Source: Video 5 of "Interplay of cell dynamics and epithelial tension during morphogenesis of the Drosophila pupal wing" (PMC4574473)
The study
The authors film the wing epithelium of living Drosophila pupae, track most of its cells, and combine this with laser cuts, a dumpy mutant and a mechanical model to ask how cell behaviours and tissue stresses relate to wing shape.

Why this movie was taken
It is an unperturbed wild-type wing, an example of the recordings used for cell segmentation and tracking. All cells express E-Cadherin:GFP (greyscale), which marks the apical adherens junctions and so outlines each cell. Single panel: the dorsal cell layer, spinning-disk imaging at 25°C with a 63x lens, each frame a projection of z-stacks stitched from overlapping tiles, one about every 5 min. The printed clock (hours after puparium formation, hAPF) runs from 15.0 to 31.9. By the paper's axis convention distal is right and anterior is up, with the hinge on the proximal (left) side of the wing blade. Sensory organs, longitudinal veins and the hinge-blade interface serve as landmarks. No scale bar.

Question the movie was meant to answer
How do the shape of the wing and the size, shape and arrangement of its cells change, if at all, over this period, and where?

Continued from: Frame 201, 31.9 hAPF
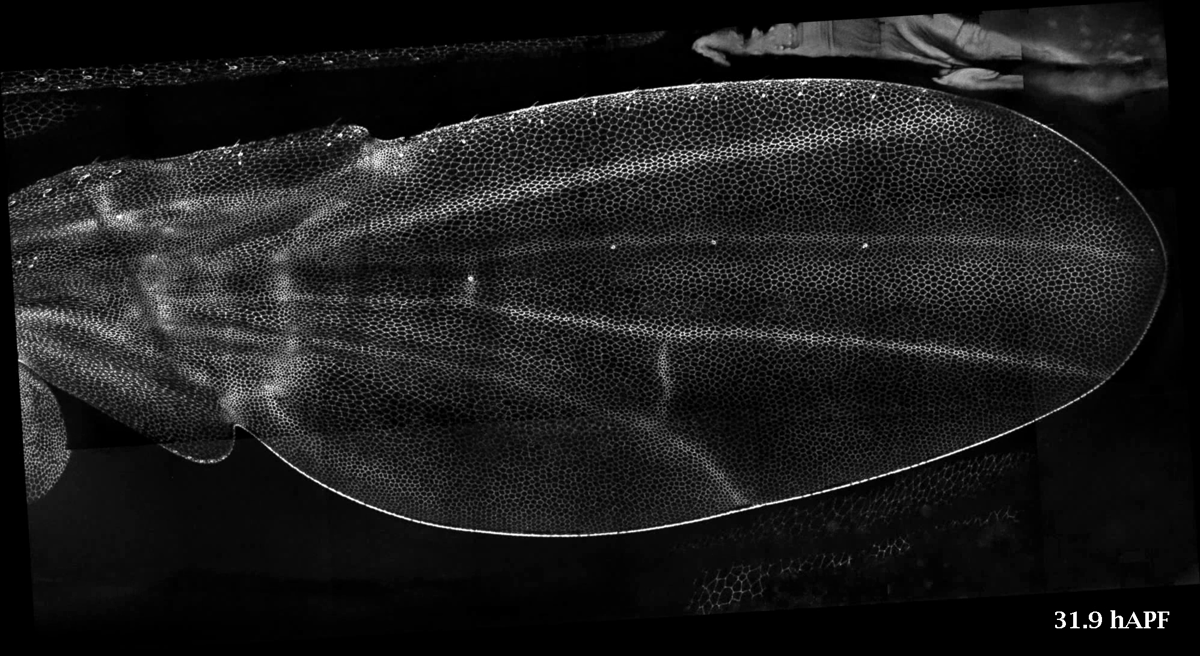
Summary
The wing is a sheet of E-Cadherin-coupled cells, and a shortening hinge appears to deform a blade held at its margin. From 15 to about 20 hAPF, cells round up, probably for mitosis, and split in regional waves, first posterior-proximally, then in the proximal blade, then distally. The posterior hinge lobe and the blade between L5 and the posterior margin keep dividing until about 23.6. The hinge shortens meanwhile, and midwing sensory organs move proximally while the tip stays nearly fixed. The blade responds in two phases. Until about 22 hAPF its cells stretch proximal-distally. Then they become compact again while the blade goes on lengthening, so the cells must be exchanging neighbours. Flow slows clearly after about 24 hAPF and has almost stopped in the blade by 28.8; the last movement is at the hinge-blade interface. Vein cells, distinct by 24.1, refine until 31.9, when margin bristles are probably emerging. Anchorage by Dumpy and blade tension come from other work, not this movie.

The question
The movie answers this largely. Between 15.0 and 28.8 hAPF the midwing organs spread apart by roughly 45% and the distance from the distalmost organ to the tip grows by over 60%, while the blade narrows by about 15% and the central hinge loses over a third of its length. From 28.8 to 31.9 the blade barely changes. Distal cells have lost about half their apical area by 20-22 hAPF, then change little. Their length-to-width ratio rises from 1.3-1.4, with no preferred axis, to 1.8-2.0 at about 22, and returns to about 1.4 by 28.8. Outlines alone cannot score exchanges. The authors' tracking of this same wing shows them oriented across the wing until about 20 hAPF, opposing elongation, and along it from about 21, when they take over. An early across-wing orientation (PMC7617321) and an elongation peak near 22.9 hAPF (PMC10843330) are reported elsewhere. Tension cannot be read from outlines.

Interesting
1. Divisions run in a regional order, and rounded cells form rows between the future veins. Vein and intervein fates may set the timing of G2 release. The order is fairly certain, the cause a guess. A FUCCI reporter with String/Cdc25 manipulation in chosen regions, or vein-fate mutants, could test it.

2. A band of small, E-Cadherin-rich cells sharpens at the hinge-blade interface after 24.1 hAPF and keeps moving after the blade stops stretching. A separate posterior notch deepens at its end. It may be a contractile boundary, or cells passively packed by hinge contraction. The band is clear, its role uncertain. Imaging myosin and comparing laser-cut recoil along and across it would distinguish these.

3. The posterior crossvein refines from a diffuse patch at 24.1 to a thin line by 28.8, as tissue flow slows. Crossvein cells may constrict or resolve their fate boundary late, or late flow may align them. The refinement is certain. Tracking these cells with a BMP (pMad) reporter, with flow reduced by cutting the hinge, could separate signalling from mechanics.

